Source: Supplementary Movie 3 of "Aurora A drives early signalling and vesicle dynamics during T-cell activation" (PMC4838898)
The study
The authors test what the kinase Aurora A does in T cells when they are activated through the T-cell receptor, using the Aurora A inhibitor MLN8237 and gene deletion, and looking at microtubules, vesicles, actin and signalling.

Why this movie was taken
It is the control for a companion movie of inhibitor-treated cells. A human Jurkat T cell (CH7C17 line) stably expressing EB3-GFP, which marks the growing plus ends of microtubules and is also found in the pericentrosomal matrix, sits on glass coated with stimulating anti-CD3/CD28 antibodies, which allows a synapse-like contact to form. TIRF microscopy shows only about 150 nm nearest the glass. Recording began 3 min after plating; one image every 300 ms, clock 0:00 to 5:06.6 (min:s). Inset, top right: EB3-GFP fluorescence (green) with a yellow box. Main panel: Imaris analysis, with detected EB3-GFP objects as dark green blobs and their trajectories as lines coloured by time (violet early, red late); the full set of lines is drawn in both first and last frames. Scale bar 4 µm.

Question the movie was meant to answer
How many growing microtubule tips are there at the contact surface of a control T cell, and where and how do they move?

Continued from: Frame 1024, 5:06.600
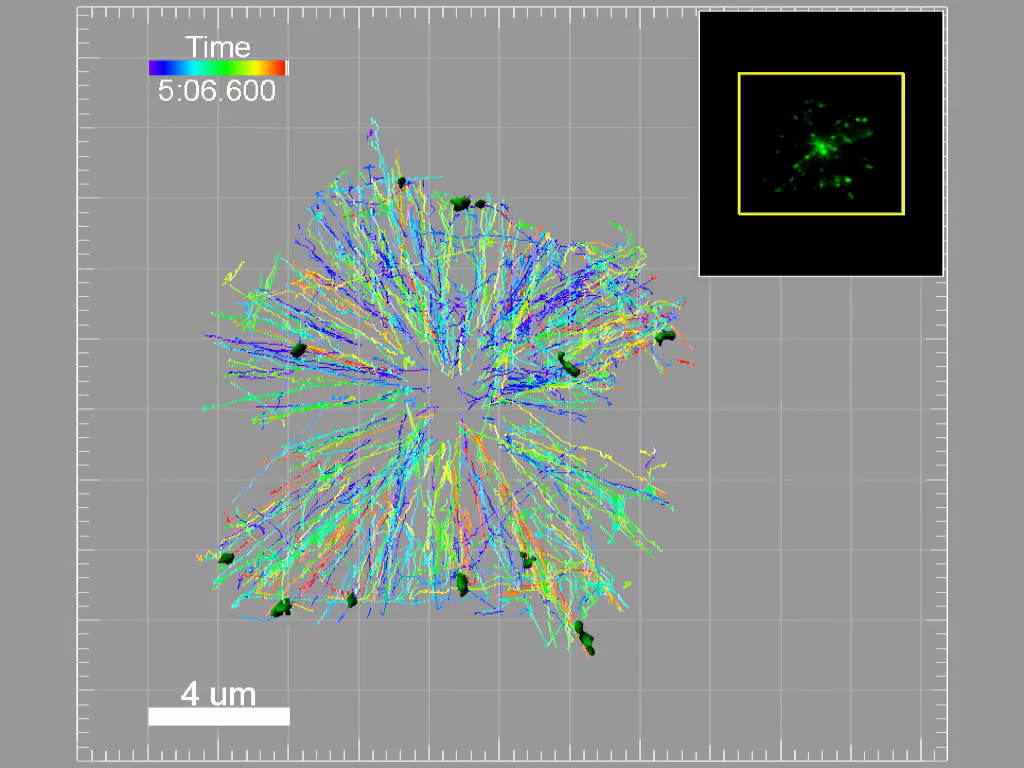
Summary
The T cell maintains a centrosome-centred microtubule aster against the activating surface by constantly replacing its growing ends. Bright pericentrosomal EB3 marks the centre throughout. During the first 45-75 s this focus moves about 1-1.3 µm away from the crowded side, toward the middle of the contact, then stays within about half a micrometre; other stimulated Jurkat cells also centre their centrosome [PMC6261991]. Comets emerge beside the focus, grow outward at roughly 0.1-0.4 µm/s (typically 0.15-0.2), slow in the outer micrometre or so, and mostly lose EB3 near the margin. Pausing, catastrophe or leaving the TIRF layer could each cause that loss. Successors often follow the same radii, perhaps by rescue or along bundles.

Growth shifts between sectors: one side was crowded at 0:30, the opposite side recovered by 0:40, and flanks emptied and refilled through 1:32. A few tips moved along the edge (1:26-1:49), entered a narrow extension (about 1:40 and 1:55), or crossed the radii (0:36-0:44, 2:23-2:35, 3:47-3:54, 5:00-5:06). Detected tips peaked at about 36 near 0:32 and 38 at 2:12-2:15. Later lulls (3:50, 4:13, 4:40) were deeper and recoveries progressively lower, ending at about 13. Total EB3 fluorescence also halves, as it does in companion recordings, so bleaching probably explains much of this trend; focus and missed comets may add to it.

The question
The movie answers this partly. At any instant the analysis detects about 9-39 growing tips, usually 25-35 until about 2:20. These are probably underestimates, because the inset keeps comets the analysis misses (0:00, 0:30, 5:06) and the bright focus and merged comets hide others, although a few margin spots that never move may not be growing tips. The doubling in the first 6 s and the final drop are probably artefacts of tracks cut short. Where and how tips move is clear: they start around the centrosome and travel outward in nearly all directions to a margin about 7 µm away; of tips followed for at least 6 s, only about one in eight moved mainly sideways or inward, and some of those are merged comets. The full track set (0:00, 5:06) shows the aster, and 0:50, 1:43 and 2:37 show individual tips. One cell cannot show what is typical or what Aurora A contributes; that needs the inhibitor-treated movie and more cells.

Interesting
First, the centrosome moves toward the middle of the contact as the early crowding on one side evens out (0:18-0:45), while sectors fill and empty out of step (0:23-0:50, 1:14-1:32). Nucleation or rescue may come in local bursts, or the moving centrosome or membrane may tilt. Confidence is high for the shift, moderate for the sector pattern, low for the cause. Test: label centrosome and membrane, image in three dimensions, and ask whether dynein inhibition stops both.

Second, EB3 objects move along the margin (1:26-1:49, 3:43-3:58) and others run across the radii well inside it (2:23-2:35, 3:47-3:54), suggesting that the edge, perhaps its actin, bends or turns back some microtubules. Confidence is moderate at the margin, since successive arrivals could mimic this, and higher for the crossing tips. Test: image whole microtubules with actin and membrane, then perturb actin acutely.

Third, some tips slow or lose EB3 short of the margin (1:16-1:21, 1:57-2:11), and others sit at the edge keeping EB3. In other Jurkat cells on anti-CD3, tips at the periphery mostly pause or stay put while the shaft buckles, and the kinesin KIF21B promotes pauses and catastrophes [PMC7817182]. Local obstacles, such a motor or spontaneous catastrophe could act here. Confidence is moderate for the slowing, low for the cause. Test: see whether stalls recur at fixed sites and coincide with actin, vesicles or KIF21B, using tubulin imaging to separate pausing, catastrophe and leaving the TIRF layer.

